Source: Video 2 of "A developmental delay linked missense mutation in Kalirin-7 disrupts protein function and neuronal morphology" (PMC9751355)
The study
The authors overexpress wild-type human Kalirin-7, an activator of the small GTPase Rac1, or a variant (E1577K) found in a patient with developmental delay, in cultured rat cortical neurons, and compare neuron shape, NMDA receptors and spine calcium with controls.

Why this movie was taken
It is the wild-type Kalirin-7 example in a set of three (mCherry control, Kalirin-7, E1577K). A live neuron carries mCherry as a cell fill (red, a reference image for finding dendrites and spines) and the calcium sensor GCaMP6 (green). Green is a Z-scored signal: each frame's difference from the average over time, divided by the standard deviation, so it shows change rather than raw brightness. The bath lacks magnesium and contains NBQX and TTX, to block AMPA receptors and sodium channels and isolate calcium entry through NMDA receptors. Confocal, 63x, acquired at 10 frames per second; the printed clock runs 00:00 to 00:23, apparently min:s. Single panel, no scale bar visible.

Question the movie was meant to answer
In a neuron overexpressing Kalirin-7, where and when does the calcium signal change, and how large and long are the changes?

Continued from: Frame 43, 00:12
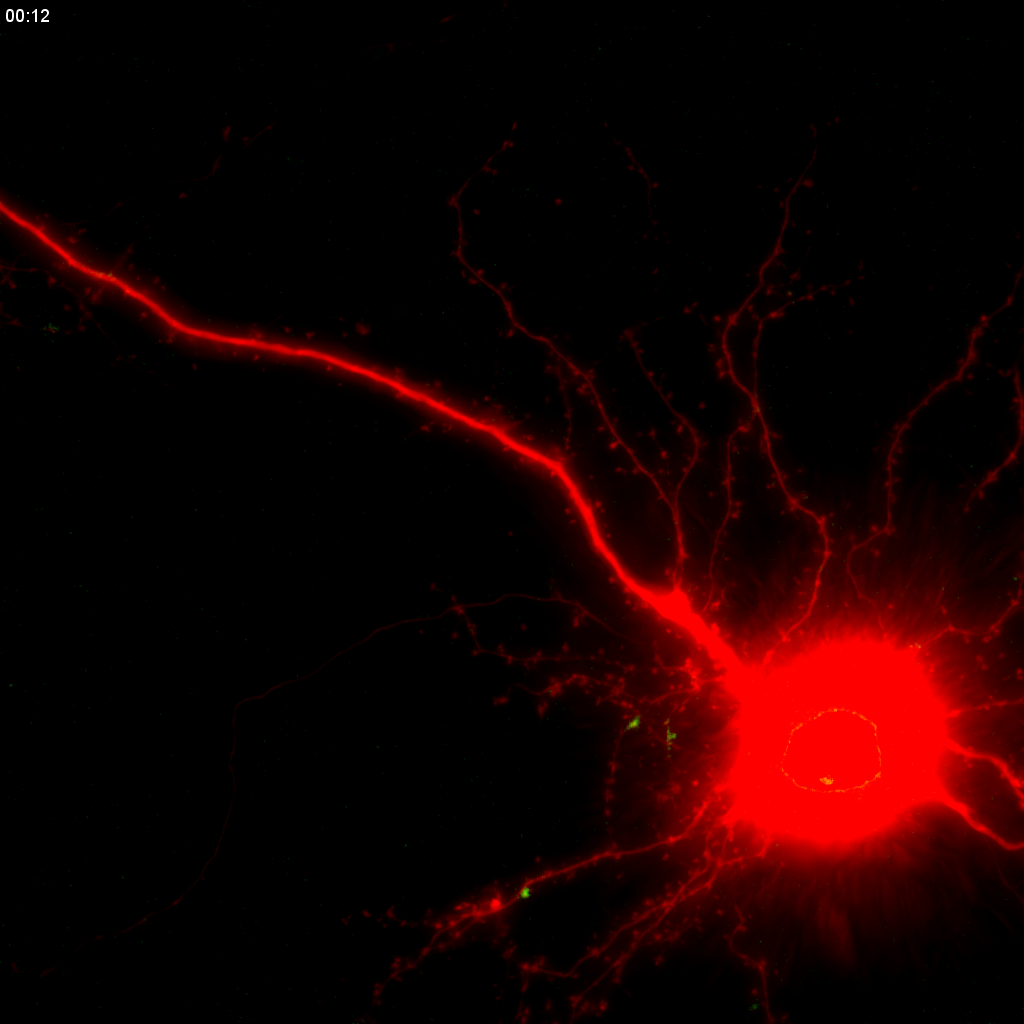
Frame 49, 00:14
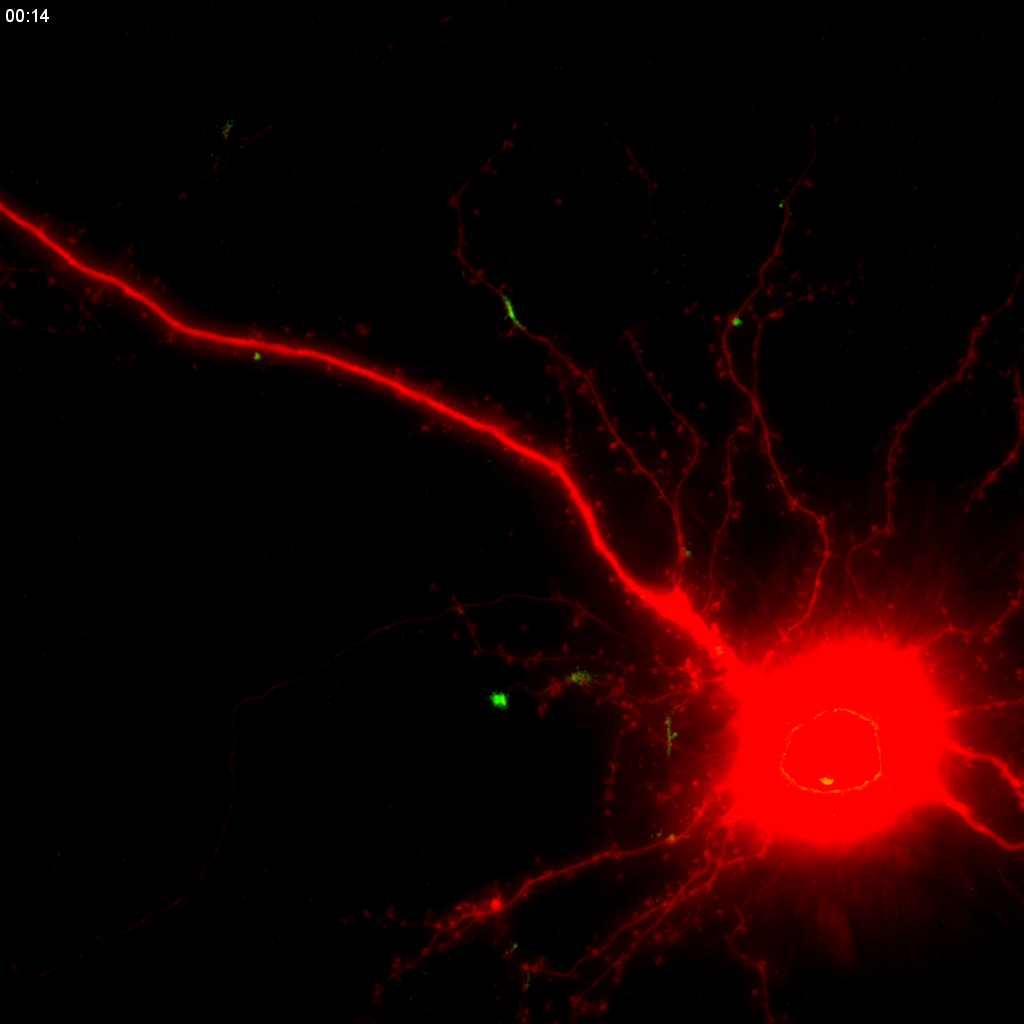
The neuron now takes up calcium in a restricted patch over its soma, but clears it without any cell-wide response. By 00:13 an elongated GCaMP6 patch appeared near the soma's edge, away from the apical dendrite, just after a compact site lit nearby. Both were gone within about a second. A dendrite crossing the soma or a patch of somatic membrane could explain the shape; the saturated mCherry hides which.

Single synapses are probably reused. At 00:14 the spine-like site beside the apical base peaked and nearly emptied within a second, at the same position where it had lit at 00:00 and 00:08. A site among the protrusions near the soma, active at 00:12, went quiet and is active again, and a probable spine on a thin dendrite dimmed, then re-brightened. Repeated release onto the same NMDA receptors is a likely cause; in hippocampal cultures in magnesium-free medium, spines average about two such events a minute, with large differences between synapses [PMC6541874].

At 00:14 an isolated mCherry-filled spot and a short dendritic shaft stretch rise abruptly. That dendrite's branch junction, closer to the soma, had flickered a second earlier, but the quiet gap in time and space argues against spread.

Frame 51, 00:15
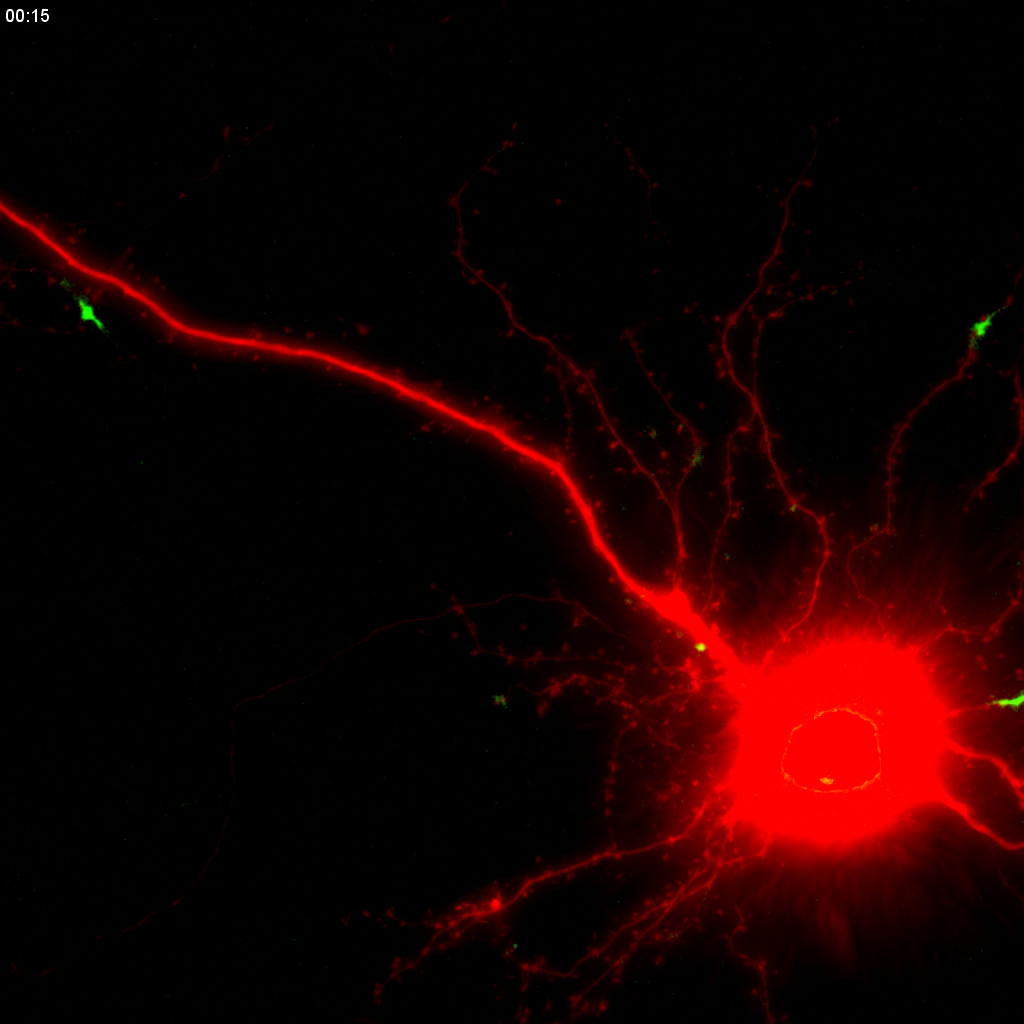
Three far-apart dendrites now take up calcium almost together, each over a short segment, while the soma shows no general rise. Between 00:14 and 00:15, GCaMP6 rises abruptly on a thin process beside the distal apical trunk, far out on a thin dendrite, and on a dendrite leaving the opposite side of the soma. The path between them stays quiet and TTX blocks sodium spikes, so coincident independent releases are likelier than a shared, cell-wide signal. Their elongated outlines suggest that calcium reached the shaft.

Clearance differs between sites. The shaft stretch lit at 00:14 emptied almost at once, whereas the isolated spot dimmed more gradually and is still faint. Diffusion along an open shaft may speed the first; longer NMDA receptor opening or poor exchange with its dendrite could slow the second.

Two neighbouring probable spines brightened and then dimmed as weak signal appeared on the nearby shaft, which could be local spread or another release. A compact site at the apical base has also switched on.

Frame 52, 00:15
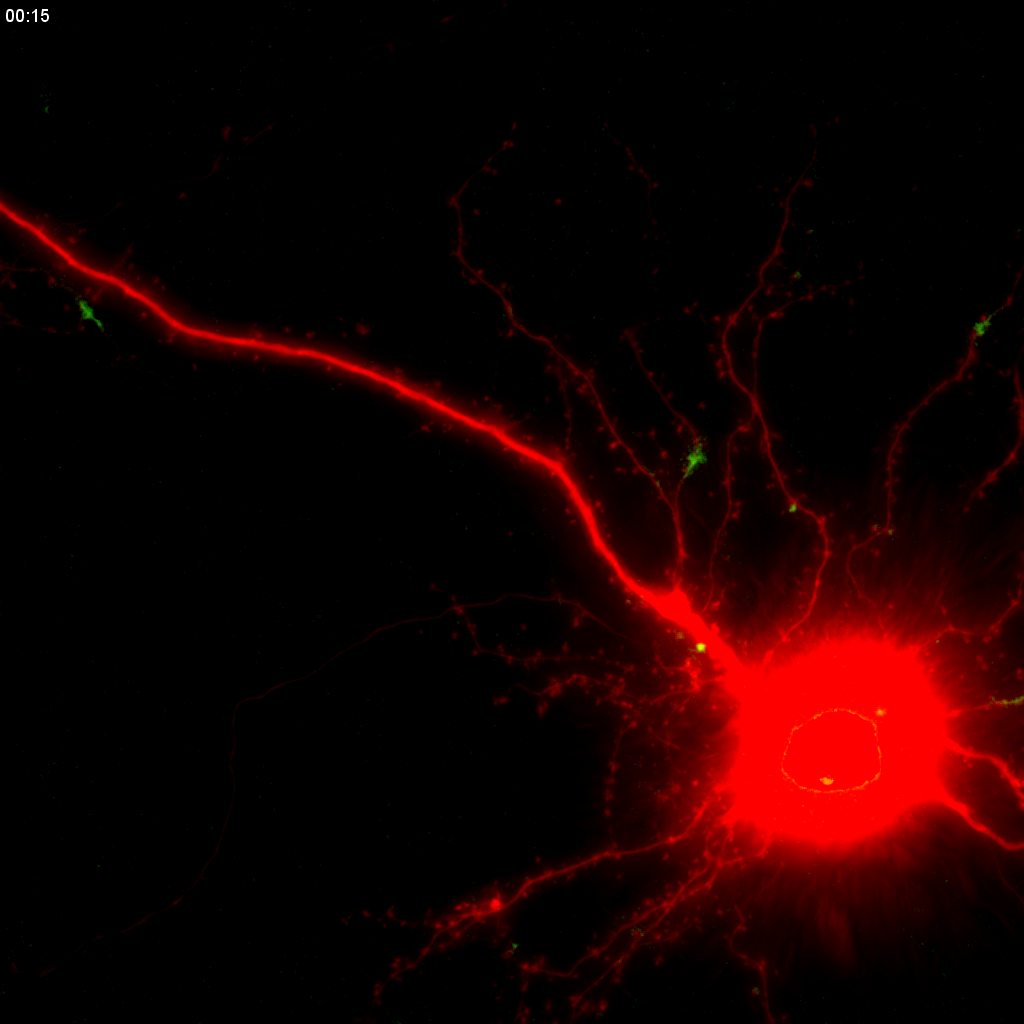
The three dendritic segments that filled together are now clearing calcium in place, while a fresh entry builds on another branch. Beside the distal apical trunk, GCaMP6 dims across the same short, tapered stretch without its edges advancing, and the far thin dendrite and the one opposite the apical side weaken too. With no travelling front, local buffering and extrusion probably dominate, although diffusion could dilute calcium below what this Z-scored signal shows.

On the thin dendrite above the apical base, the weak shaft signal has strengthened into a bright, irregular patch while the two neighbouring spine sites faded. Calcium merely leaking from them should weaken as it spreads, so a new release onto local NMDA receptors, or amplification by internal stores, now looks likelier.

The compact apical-base site stays active, and a small spot appears over the soma near the nucleus, without a general somatic rise. The slower isolated spot has finally emptied, about a second after it lit.

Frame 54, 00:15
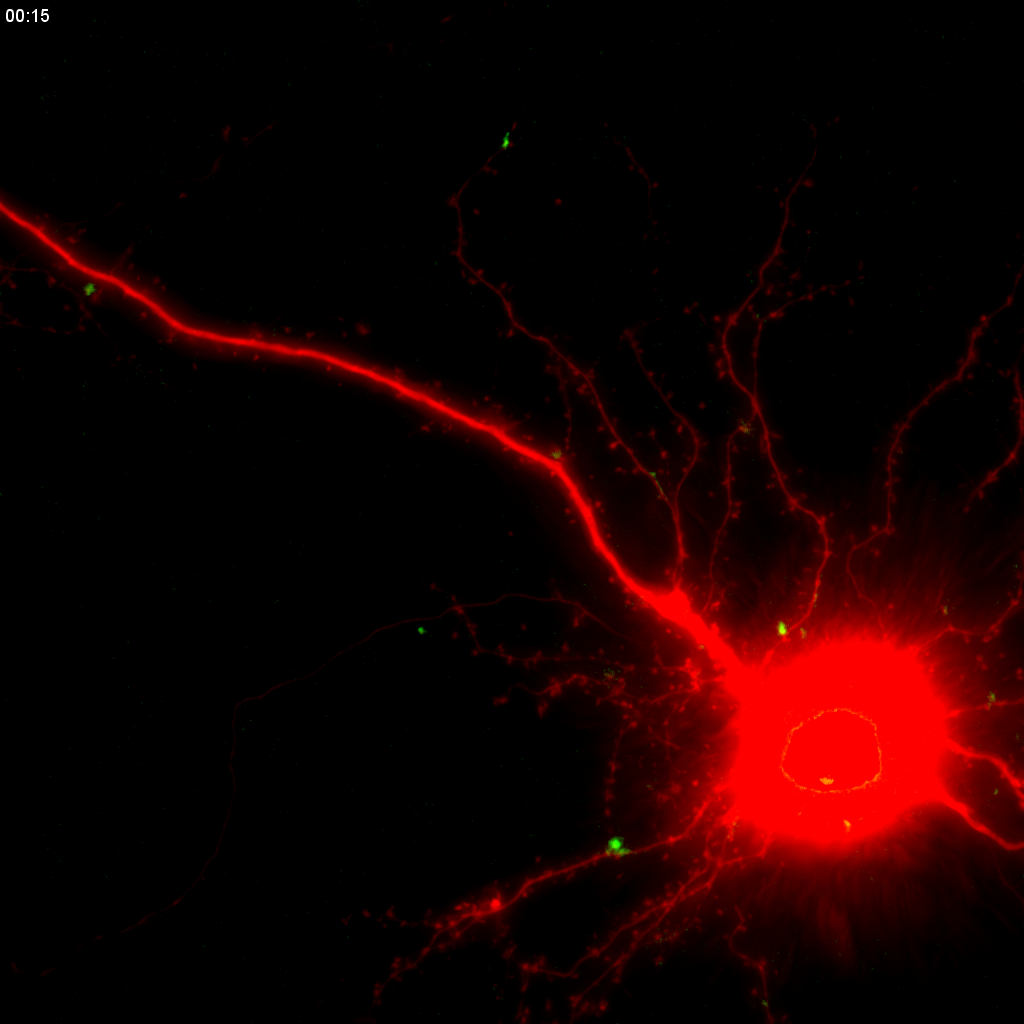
The dendrite empties its large shaft patch within a fraction of a second while the neuron takes up calcium at a new set of synapses. Above the apical base, the irregular GCaMP6 patch disappears abruptly, whereas the compact site at the base dims before going quiet. Diffusion along the open shaft probably helps clear the patch, while a spine neck or longer NMDA receptor opening could slow the other.

On a basal dendrite, a probable spine lights up strongly, with weaker signal in the shaft just beneath it. That pattern fits calcium, or calcium-bound sensor, leaking from the spine, but both rise together, so direct shaft entry remains possible. A probable spine at the soma's edge builds up more gradually, and a distal dendritic tip brightens.

Beside the distal apical trunk, a compact neighbouring site lit as the tapered stretch cleared, then began to dim; separate release seems likelier than spread, though close contact leaves spread possible. The soma shows only small spots.

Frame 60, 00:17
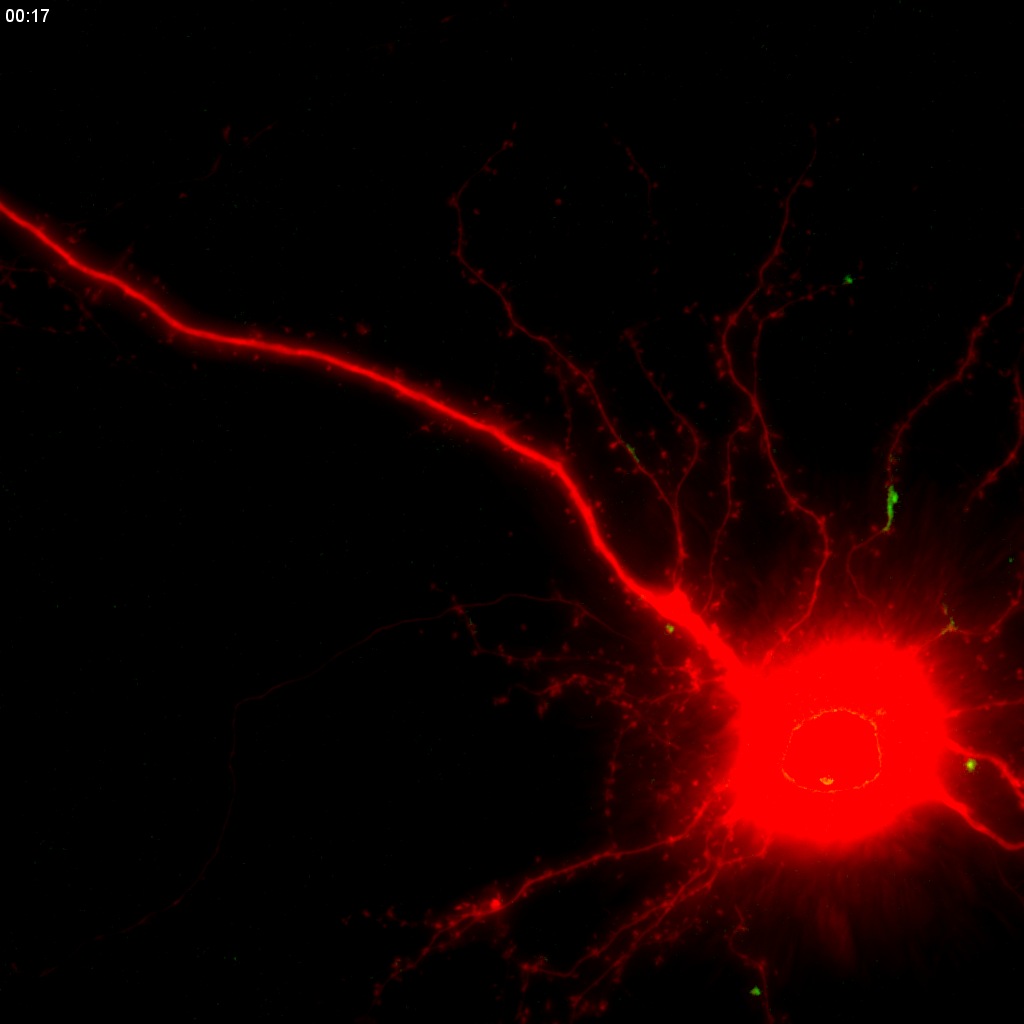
The neuron clears the basal spine and then lets calcium into dendritic shafts on two other branches, without involving its soma. At the basal spine, the weak shaft signal goes before the spine's own, which empties later in 00:16. That order fits slight leakage into a shaft that dilutes calcium quickly, while the neck holds the rest. The site at the soma's edge empties sooner.

At 00:16, GCaMP6 rises faintly along two sister branches, then disappears. At 00:17 their parent shaft, just on the soma side of the junction, lights up and clears within a fraction of a second. The quiet gap favours a new entry over flow from the branches. A neighbouring dendrite then fills abruptly along its shaft, probably from strong or clustered NMDA receptor opening, perhaps aided by internal stores.

A compact site beside the axon-like process stays active through most of 00:16. It could be a bouton or an unseen dendrite's spine. New compact sites appear near the apical base and beside a dendrite opposite the trunk.

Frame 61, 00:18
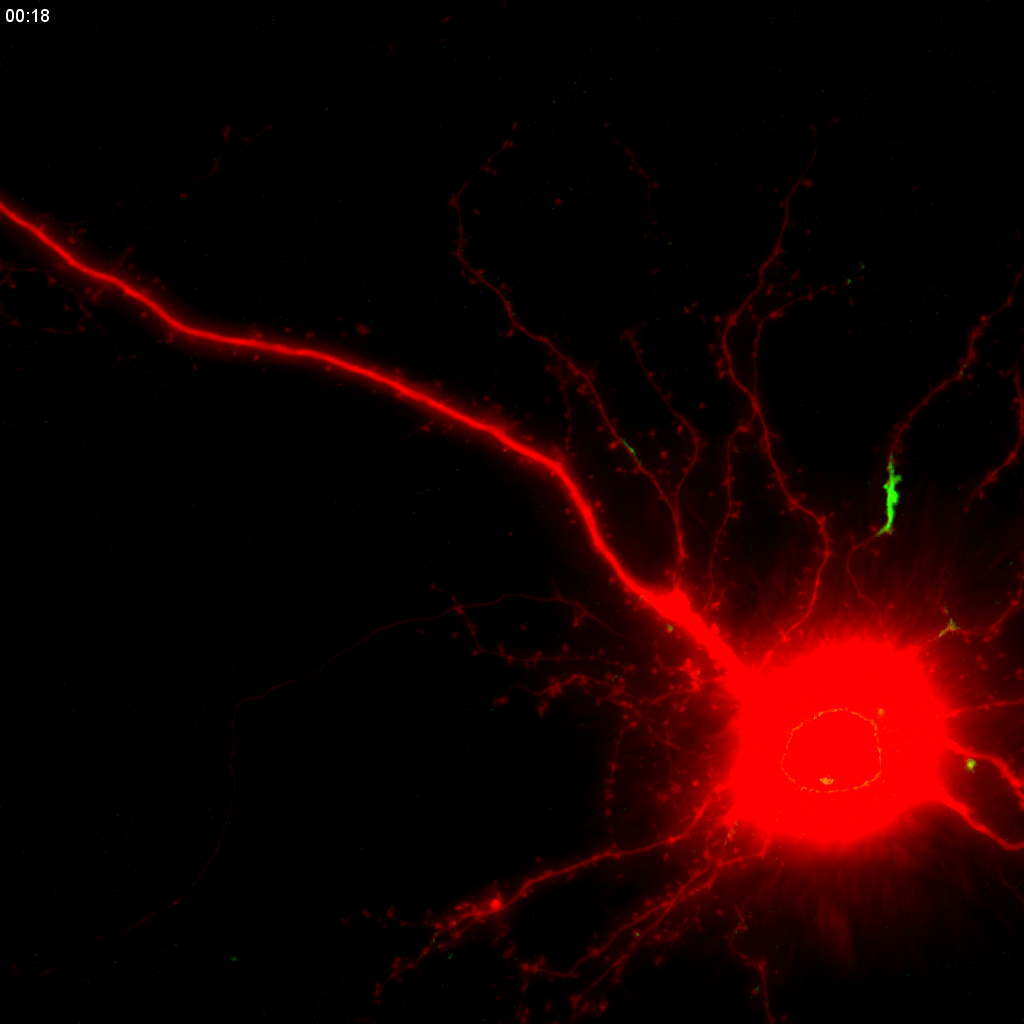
The dendrite keeps loading calcium into the shaft segment that lit at 00:17, so this event is still building rather than peaking at onset. GCaMP6 strengthens along the segment and its edges advance both ways, farther outward than toward the soma, so that the lit length nearly doubles in about 0.3 s and now takes in short side protrusions, probably spines. The basal event at 00:05 also widened, but its peak fell as it did so, as simple spreading predicts. Here the centre strengthens, so entry through NMDA receptors, or release from internal stores, probably continues while calcium or calcium-bound sensor diffuses outward. The widening may be partly apparent, as weak flanks rise above the display's threshold. The rest of that dendrite stays almost silent, so buffering and extrusion still contain it.

Meanwhile, the compact sites at a distal branch tip, at the apical base and on a basal dendrite nearly empty, while the one opposite the trunk dims more slowly. A forked segment near the soma's edge fills slightly, without a general somatic rise.

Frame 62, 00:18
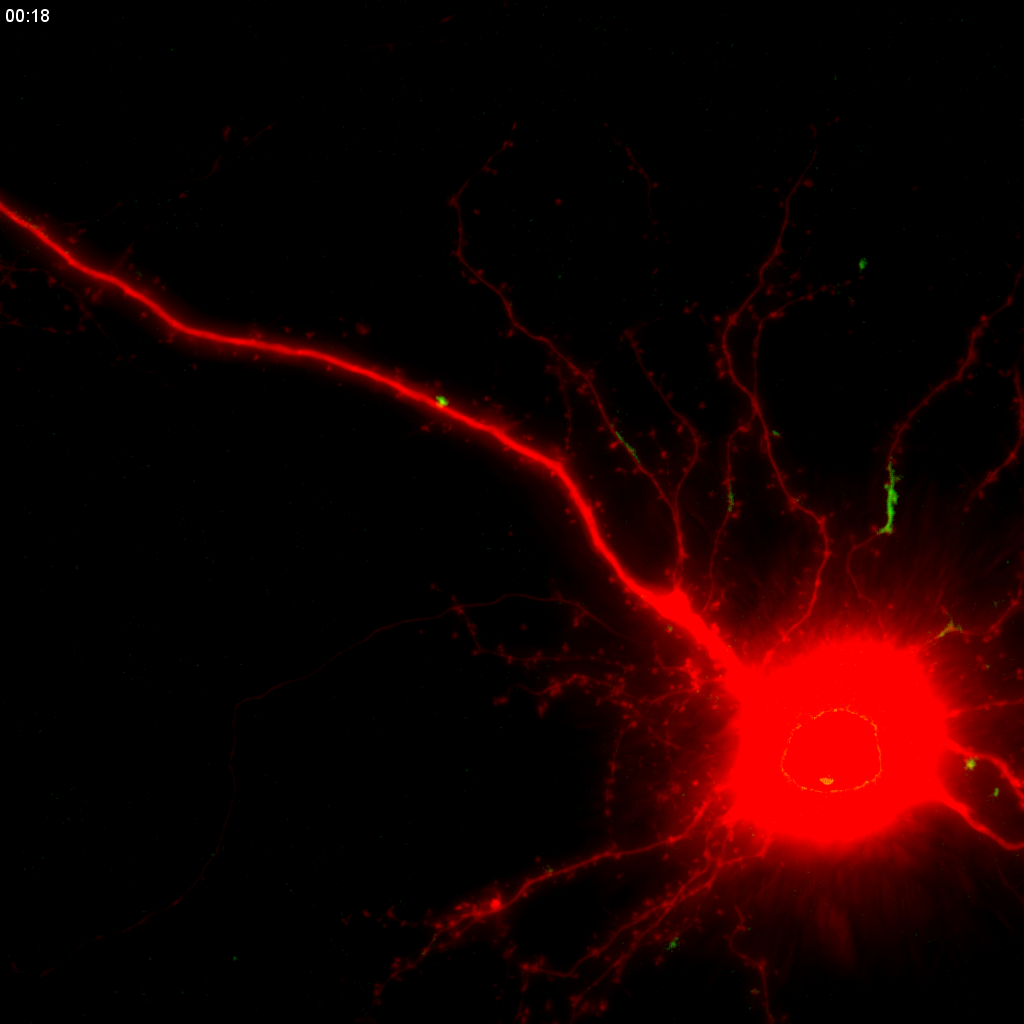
The dendrite has passed the peak of its large shaft event and is now clearing calcium, so the source that was feeding it has probably weakened. GCaMP6 dims along the whole segment and its flanks thin, while its ends stay put or draw back slightly. The earlier widening has therefore stopped rather than become a travelling wave. About half the signal remains after 0.3 s, more than in most smaller shaft patches, although the branched segment at 00:08 held on longer. A longer loaded stretch loses calcium less readily by diffusion through its ends, and residual NMDA receptor opening or store release could also prolong it.

Elsewhere, new entries begin independently. A probable spine beside the apical trunk lights abruptly, while the trunk itself stays quiet. At the distal branch tip, one spot fades as its neighbour strengthens, suggesting separate releases, though short-range spread is possible. Weak shaft signals lengthen or appear on two thin dendrites. Opposite the trunk, the older site dims as a smaller one lights nearby. The soma still shows no general rise.

